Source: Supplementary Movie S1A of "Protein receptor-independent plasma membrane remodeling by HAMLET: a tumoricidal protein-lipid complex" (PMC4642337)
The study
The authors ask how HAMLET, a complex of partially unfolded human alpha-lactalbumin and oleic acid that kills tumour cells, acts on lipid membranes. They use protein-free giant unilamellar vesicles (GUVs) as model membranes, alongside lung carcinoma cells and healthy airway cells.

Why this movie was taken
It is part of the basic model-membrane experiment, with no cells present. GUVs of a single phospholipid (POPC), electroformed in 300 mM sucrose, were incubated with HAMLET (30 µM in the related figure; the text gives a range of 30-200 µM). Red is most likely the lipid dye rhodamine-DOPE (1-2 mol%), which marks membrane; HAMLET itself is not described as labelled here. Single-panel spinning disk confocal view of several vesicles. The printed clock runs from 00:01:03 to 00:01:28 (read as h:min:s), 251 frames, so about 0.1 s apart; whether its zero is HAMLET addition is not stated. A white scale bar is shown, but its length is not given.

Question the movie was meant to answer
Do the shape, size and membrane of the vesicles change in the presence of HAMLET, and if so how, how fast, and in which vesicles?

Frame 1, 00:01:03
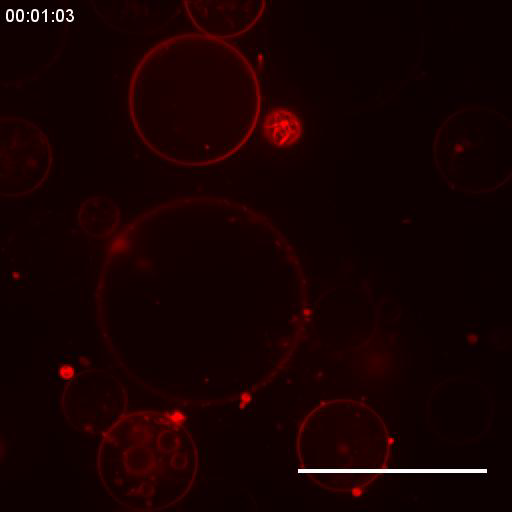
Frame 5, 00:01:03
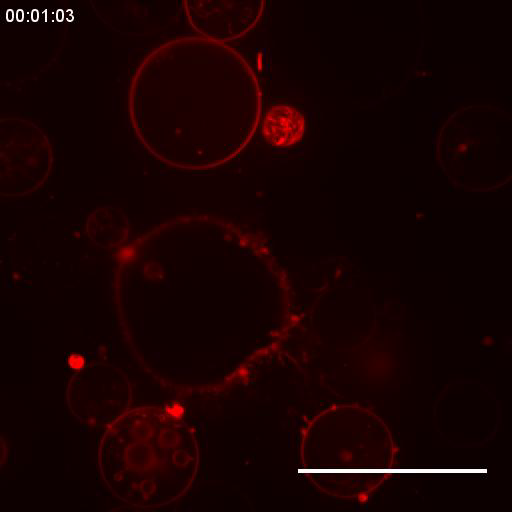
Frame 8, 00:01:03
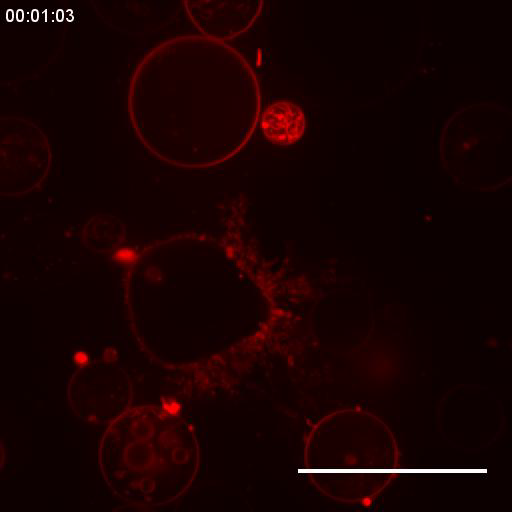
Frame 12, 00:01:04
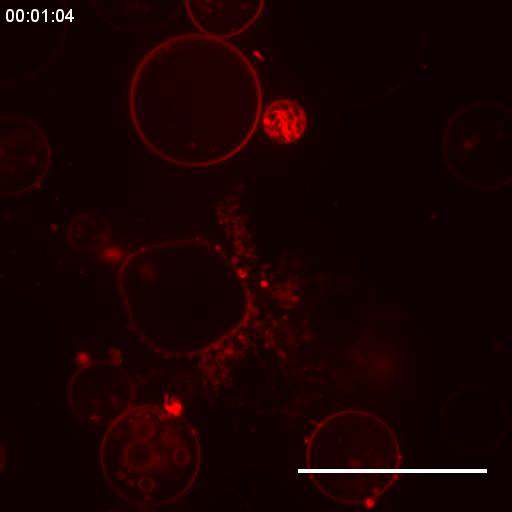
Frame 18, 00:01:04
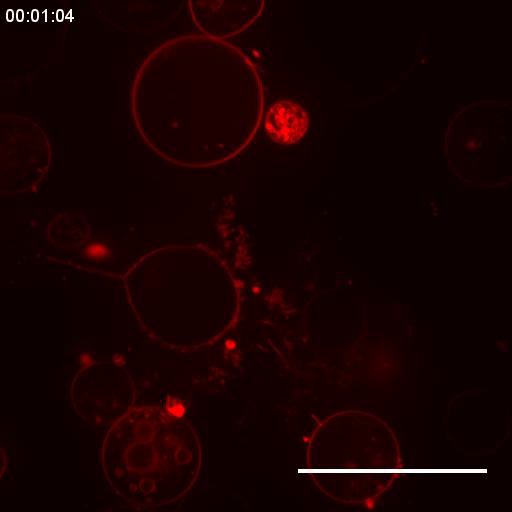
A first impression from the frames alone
The granular coat stays roughly in the original footprint of the vesicle, like retraction fibres left behind by a receding rim. Seen: the fringe appears where the rim was and does not follow it inward. At frames 129-158 the strands are roughly radial, and the later mat covers much of the area the vesicle first enclosed, while its outer extent hardly changes. Inference: tubules may be drawn out passively between the receding bilayer and pinned points on the glass, on neighbouring vesicles or in a lipid meshwork, instead of being pushed out by HAMLET-induced curvature. The two mechanisms predict different growth sites: pinned outer ends with lengthening at the rim, or free outer tips that advance. Established: adhesion points can pull tubes from fluid bilayers. The background and notes treat the fringe mainly as buds or tubules made by curvature.

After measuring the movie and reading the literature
Early shed membrane moves inward with rim
The fuzzy membrane around one shrinking lipid bubble stays roughly inside the bubble's first outline, but its early clumps moved inward with the edge, and one neighbouring bubble grew a similar coat outward while hardly shrinking, so the coat is probably not just membrane left stuck behind a retreating edge.

The first reader saw that the coat around the collapsing vesicle occupies the area the vesicle first enclosed, and suggested it is left behind like retraction fibres. The observation is partly right. The explanation is not supported, though it is not excluded for the later mat.

What could not be tested comes first: there is one optical plane, no passivated-glass comparison, and no tubule resolved from base to tip. Cause is therefore inferred.

I fitted the starting rim (R = 102.5 px). From frame 60 on, about 1% or less of coat pixels lie outside it, and the radius holding 90% of the coat stays at 79-88 px while the lumen shrinks from 43 to 20 px by frame 158. The coat does stay inside the old outline.

It was not simply laid down there. In the first seconds, 4 of 4 clump tracks moved inward, for example from 96 to 71 px. The receding left rim left almost nothing at frames 30-60 (0-5% coverage in 3 of 8 sectors). The final mat is centred near the remnant, about 24-28 px from the original centre.

Two single cases separate pulling from protrusion. One neighbour, the upper vesicle, grew a coat from about 6-7 to 25 px beyond its rim while its radius fell only 2.4 px; part of that gain coincides with a focus or stage jump. In S1C, one vesicle ruptured and recoiled, and its old lower rim went from full coverage to 7%. So, in one case each, a coat formed without much rim recession, and recession left almost no coat. S5 tubules look free-tipped by eye.

Evidence against my reading: one of two late clumps stayed fixed for eighty frames; late outward advance is clear in only 1 of 6 sectors, the left (57 to 76 px); and thin pinned tethers do exist, one here and one in S1C. Later stretching between a tangled coat and the retreating rim therefore remains possible (about 15%).

The best reading (about 70%) is close to the paper's: external tubules protrude while the lumen empties, and the footprint match follows from short tubules around a strongly shrinking vesicle. Outflow may have helped the first fringe. The component controls show no external coat in sampled frames or in Figure 2D, but they do not collapse and so do not test pulling. Figure 1A shows this very vesicle and its mat, and 1B draws it, so little here is new. Figure 3, with tumour-lipid vesicles, was not opened.

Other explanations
1. PASSIVE RETRACTION FIBRES pinned on glass, neighbours or a lipid meshwork (reader's inference): about 15% as main source. For: radial strands, constant outer extent, one fixed late clump of two, no advance in most late sectors. Against: 4 of 4 early tracks inward, bare left side, upper vesicle's coat, S1C's empty outline. A minor contribution is visible: one tether to a bright blob on the left (frames 15-40) and one beaded tether to a neighbour in S1C (frames 16-50); these are sparse.

2. FLOW-DRIVEN first fringe: lumen fluid leaving on the right carries lipid out. About 10% as main source, perhaps 20% as a contributor at frames 4-12. For: outward-pointing filaments on the right as the vesicle shrinks. Against: no pore seen in plane; does not explain the upper vesicle.

3. FOCUS OR STAGE SHIFT makes the later coat appear: about 5% as main cause. For: jumps at 47-48 and 155-156, with extra coat visible at 47-50 and near the onset on the upper vesicle. Against: coat keeps increasing between the jumps (4055 coat px at frame 90, 7770 at 143).

4. COMPRESSION: blockiness is visible, but cannot make clumps that track for tens of frames. Negligible.

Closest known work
PMC4642337 (source, opened): same vesicle, same coat, growth explanation; does not test where tubule ends sit, in the passages read.
PMC3705284 (opened, passages) is the nearest other paper: melittin 'phased shrinkage', with small bright particles on liposome surfaces and rapid size loss. Same: surface structures plus fast shrinkage in protein-free liposomes. Differs: particles/condensed liposomes, dark-field, other agent.
PMC1790702 (opened, passages): peptide tubulation of GUVs, with size loss or bursting for some; tubes go inward.
PMC2826418 (opened, passages): HAMLET binds and perturbs GUVs, and causes leakage from large unilamellar vesicles; no external coat in the passages read.
PMC6081385, PMC6096984 (abstracts only): nanotubes or buds on deflation or area increase.
Searches for retraction fibres left by receding vesicles found no match.
Left as new: only the end-position measurements on this one vesicle and its neighbour, which are a check of the published account, not a new finding.

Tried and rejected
Polar texture correlation in a window moving with the rim mixes rim and coat motion; it gave mostly inward shifts early, but also +6 and +11 px in the lower sector at frames 10-14, and was not used. Fixed-threshold outer edges break where gaps split the coat (upper-right and right, frames 15-30; right at 100) and near the lower neighbour. The rim fitter reads about 6 px low at frame 1 and stops at frame 175, so later 'residual centre' values repeat that last fit. The 12% of pixels beyond R at frame 46 (10% at frame 12) come partly from background structures at lower right, not separated. S1C lower-area coverage after frame 40 (0.34-0.57) is unusable because the residual vesicle returns there; the old-rim arc was used. S4 vesicles that look smaller may be leaving the plane. S2 and S4 were only viewed on sampled frames. S1B was judged by kymograph only.

